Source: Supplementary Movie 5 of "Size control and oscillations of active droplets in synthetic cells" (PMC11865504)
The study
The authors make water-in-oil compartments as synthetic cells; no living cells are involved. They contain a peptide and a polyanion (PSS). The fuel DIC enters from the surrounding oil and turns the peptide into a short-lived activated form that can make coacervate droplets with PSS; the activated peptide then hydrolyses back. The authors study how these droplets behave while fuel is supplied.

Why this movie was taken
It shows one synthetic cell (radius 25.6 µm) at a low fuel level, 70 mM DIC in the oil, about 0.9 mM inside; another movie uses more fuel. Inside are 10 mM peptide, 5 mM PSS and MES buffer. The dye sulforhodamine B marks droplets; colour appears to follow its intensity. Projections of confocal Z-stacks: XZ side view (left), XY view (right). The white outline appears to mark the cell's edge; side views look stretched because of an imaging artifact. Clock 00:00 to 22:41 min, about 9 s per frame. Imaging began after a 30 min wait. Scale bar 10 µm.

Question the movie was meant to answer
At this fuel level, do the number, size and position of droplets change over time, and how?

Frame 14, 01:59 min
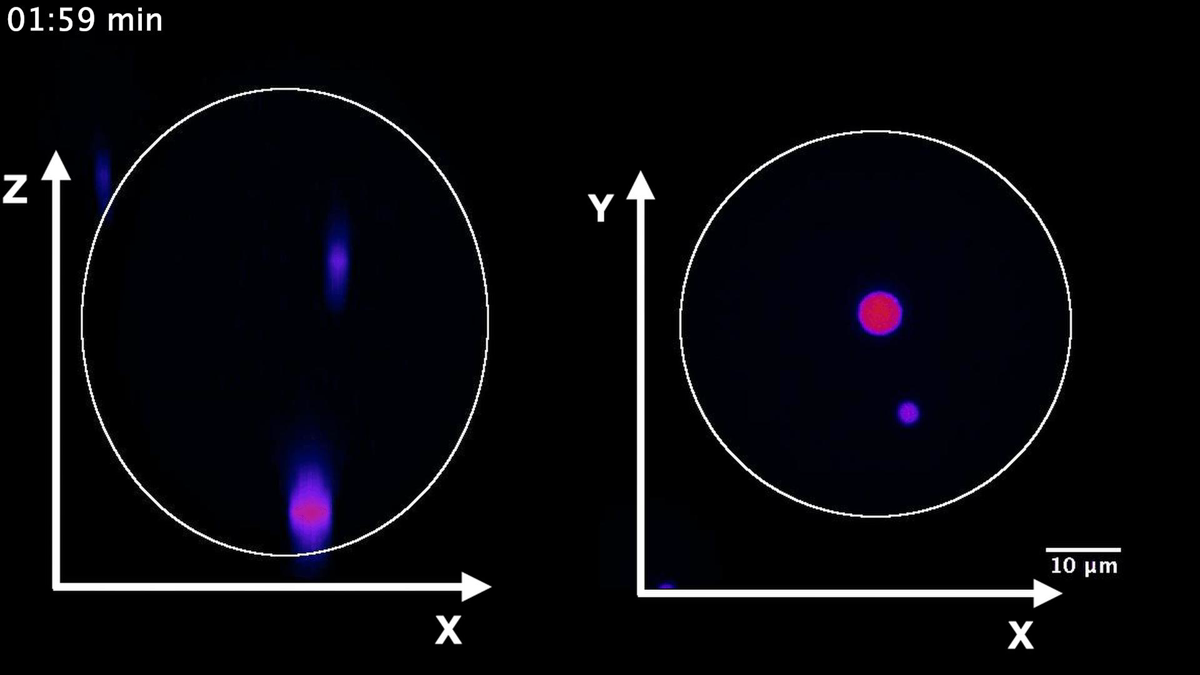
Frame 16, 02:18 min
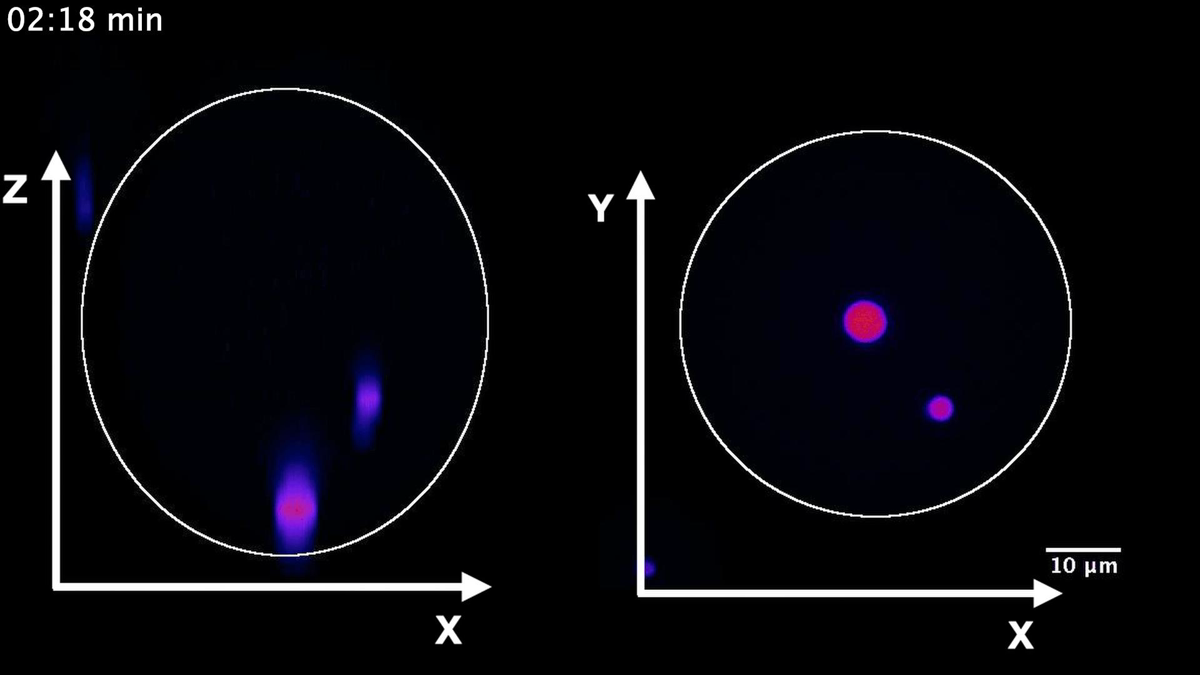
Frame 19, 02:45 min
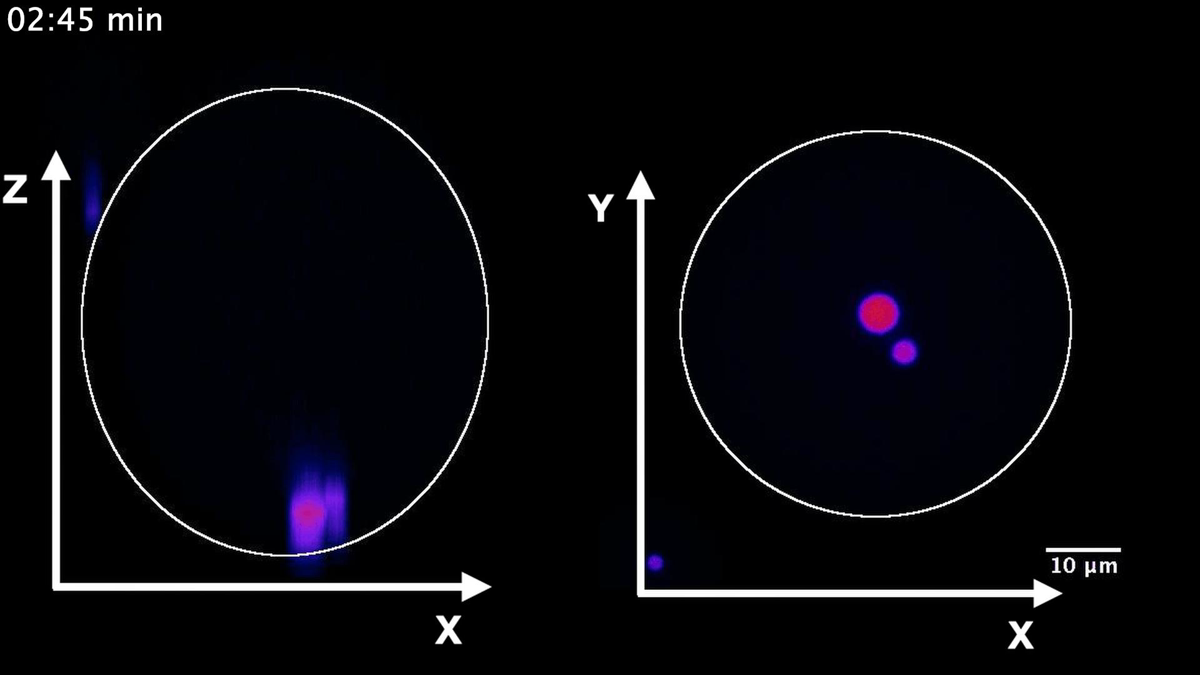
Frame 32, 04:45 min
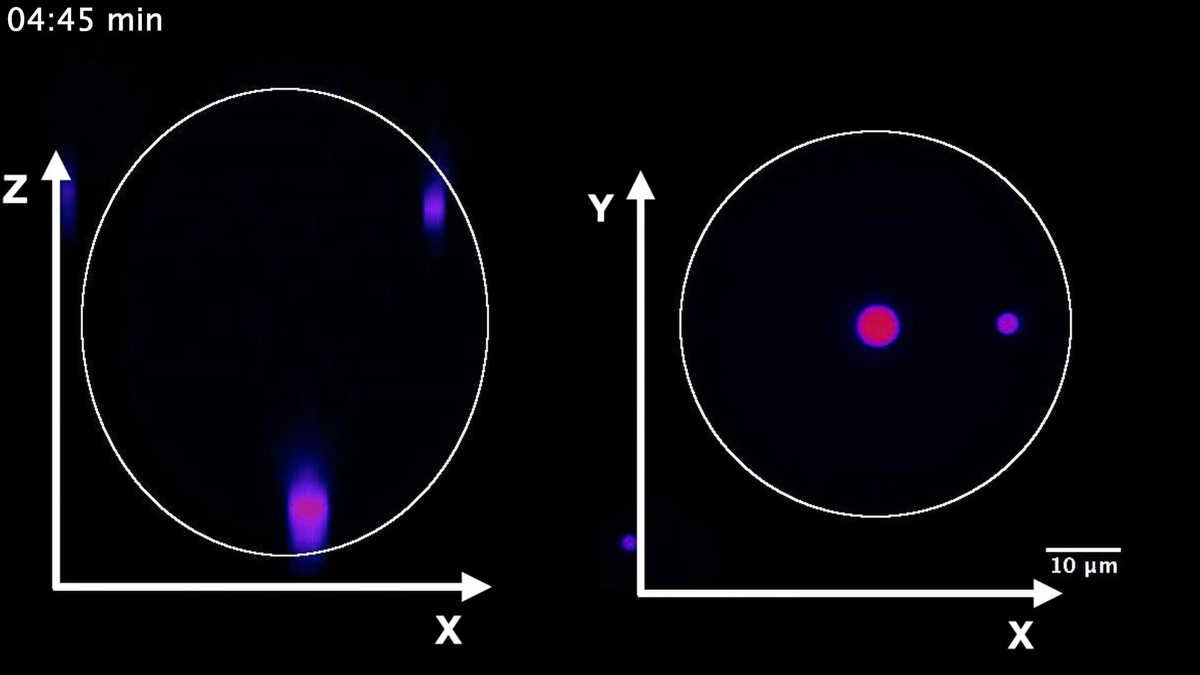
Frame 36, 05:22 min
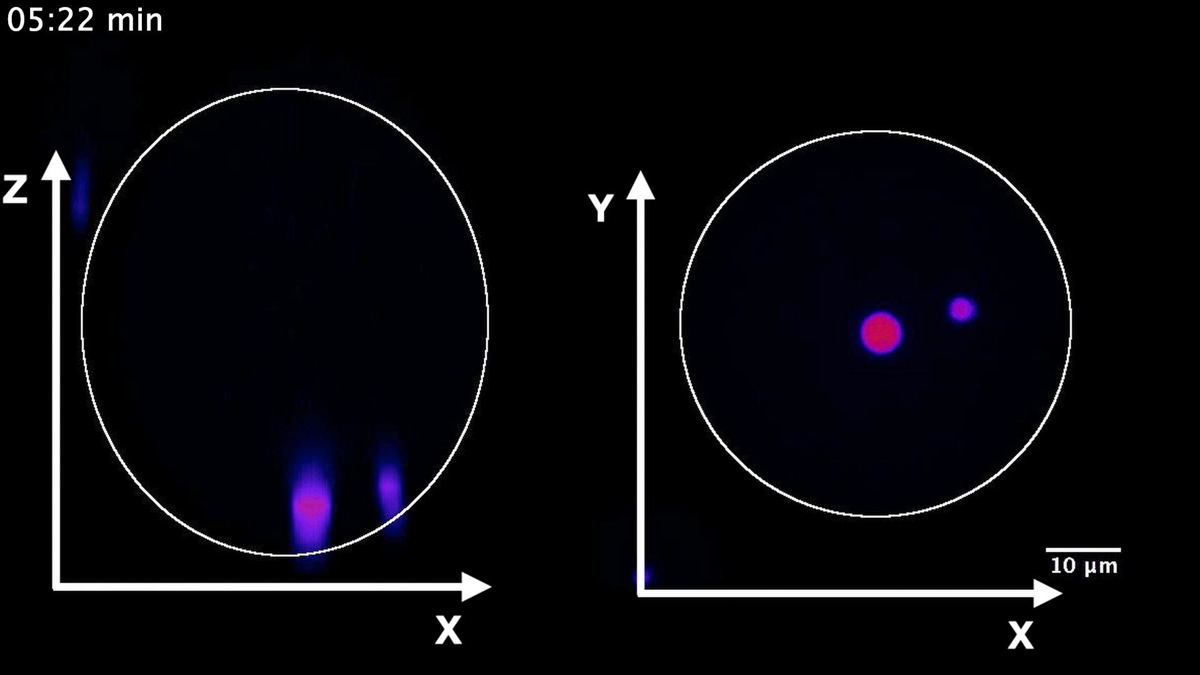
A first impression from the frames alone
The large droplet shrinks whenever a small one grows, the reverse of Ostwald ripening. Frames and notes: in each round the settled droplet narrows from about 5.7-5.9 to 5.1-5.4 µm while a newborn grows to 3.3-3.6 µm, and fusion restores it. Loss begins while the droplets are still more than 15 µm apart, so contact cannot cause it. Between fusion and the next birth its size hardly changes. Established: passive coarsening should dissolve small droplets in favour of large ones. Inference: turnover by activation and hydrolysis moves condensed material to the smaller droplet through the solution. Sinking and fusion reset this before the sizes can equalise. Gravity may therefore hide an active tendency toward equal droplets.

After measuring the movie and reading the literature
Big droplet shrinks while a new one grows
In one fuelled synthetic cell, in all six rounds the large floor droplet lost 17-32% of its volume while a new small droplet appeared and grew, whereas it changed little in six of seven periods when it was alone; the authors already plot this and explain it by active size control.

The cause cannot be tested in this movie: nothing reports peptide or fuel, and there is one cell at this fuel level. What follows is seen unless marked as inference.

A large coacervate droplet sits on the floor. Six times a small one appears higher up, sinks and joins it. In 6 of 6 rounds the large droplet loses 17-32% of its volume while the newborn grows to about 3.1-3.4 µm across. Fusion restores it.

The timing was tested with a free broken-stick fit. The loss steepens in 6 of 6 rounds, between one frame before and three frames after the newborn is first detected, under four segmentation rules. Rates are -9 to -22 µm3/min with a newborn and -0.3 to -3.6 in six of seven solitary periods. At matched times after fusion, five rounds give -7 to -16 and the one tail without a newborn gives -0.3. First-detection distances are 7-18 µm in XY, so contact is unlikely, but the reader's 15 µm is too general.

Several results count against a clean story. Frames 1-11 shrink at -7.9 with no newborn visible. The slope is already slightly negative before the break in 6 of 6. Summed volume falls in every pair period, and in some rounds the large droplet keeps shrinking when the newborn has stopped growing. In 4 of 6 rounds the fused droplet exceeds the sum before fusion, so small volumes may be underestimated.

The paper's explanation is size control: uptake follows area, loss follows volume. The gel movie agrees: sizes converge without fusion (r = -0.95, 27 droplets). Yet the model optimum is about 0.75 µm radius, while here a lone droplet of about 2.7 µm radius is nearly steady and newborns grow past 1.5 µm. Competition for a limited supply of activated peptide would fit; that is my inference. A tendency toward equal sizes is not shown in this cell, because fusion ends every round.

The finding is in the source paper. Supplementary Fig. 15A overlays droplet number and large-droplet volume for this condition and shows the fall in the two-droplet periods and the rebound; the text says the volume peaks after fusion and decreases until the next. Theory of suppressed ripening is older. What is left is a timing detail: the shrinkage speeds up near the birth rather than running evenly. To test its cause, image several low-fuel cells with raw Z-stacks and compare long solitary periods with pairs kept apart.

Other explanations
(a) Steady shrinkage of an oversized droplet after fusion, unrelated to the newborn: about 12%. For: frames 1-11, negative slope before the breakpoint in 6 of 6. Against: the slope steepens near birth in 6 of 6 and the one long newborn-free tail is -1.4 µm3/min over 2.75 min, n = 1.

(b) A shared change in fuel or activated peptide that drives both birth and shrinkage: about 8%. Not excluded; needs a concentration readout.

(c) Imaging or threshold artefact: about 4%. Against: four segmentation rules agree and the authors' volumes show the same sawtooth. It may still explain the volume jump at fusion.

(d) Contact or wetting: about 1%. Against: first-detection XY distances of 7-18 µm, 6 of 6, with steepening within -1 to +3 frames.

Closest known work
Nearest: PMC11865504 (source, opened). Same size changes, plotted in Supp. Fig. 15A and explained by size control. Left as new: only the timing statement that the shrinkage steepens within -1 to +3 frames of newborn detection, which the figure shows but the text I read does not discuss.

PMC8241490 (passages opened): says active-droplet theory can suppress Ostwald ripening and give droplets of similar size; theory, no birth and fusion cycle.
PMC8217494 (passages opened): active coacervates with no measurable Ostwald ripening; attributes it to coacervate thermodynamics.
PMC9400878 (passages opened): related fuel-driven droplets; volume-scaled decay as fuel runs out.
PMC13643503 (search result only): reverse Ostwald ripening proposed for transcriptional condensates.

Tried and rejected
Side-view sizing failed at first on the axis line; the repeat merged newborn and large droplet in some frames and was not used for volumes, so 3D distance is missing. Strict conservation of condensed volume fails in 6 of 6 pair periods. A constant shrinkage rate fails the broken-stick test. Movies 1 and 2 were not tracked: crowded, frequent fusion. My earlier wordings 'a fifth to a quarter' and 'separations of 10-20 µm' were too neat and are replaced by measured values.

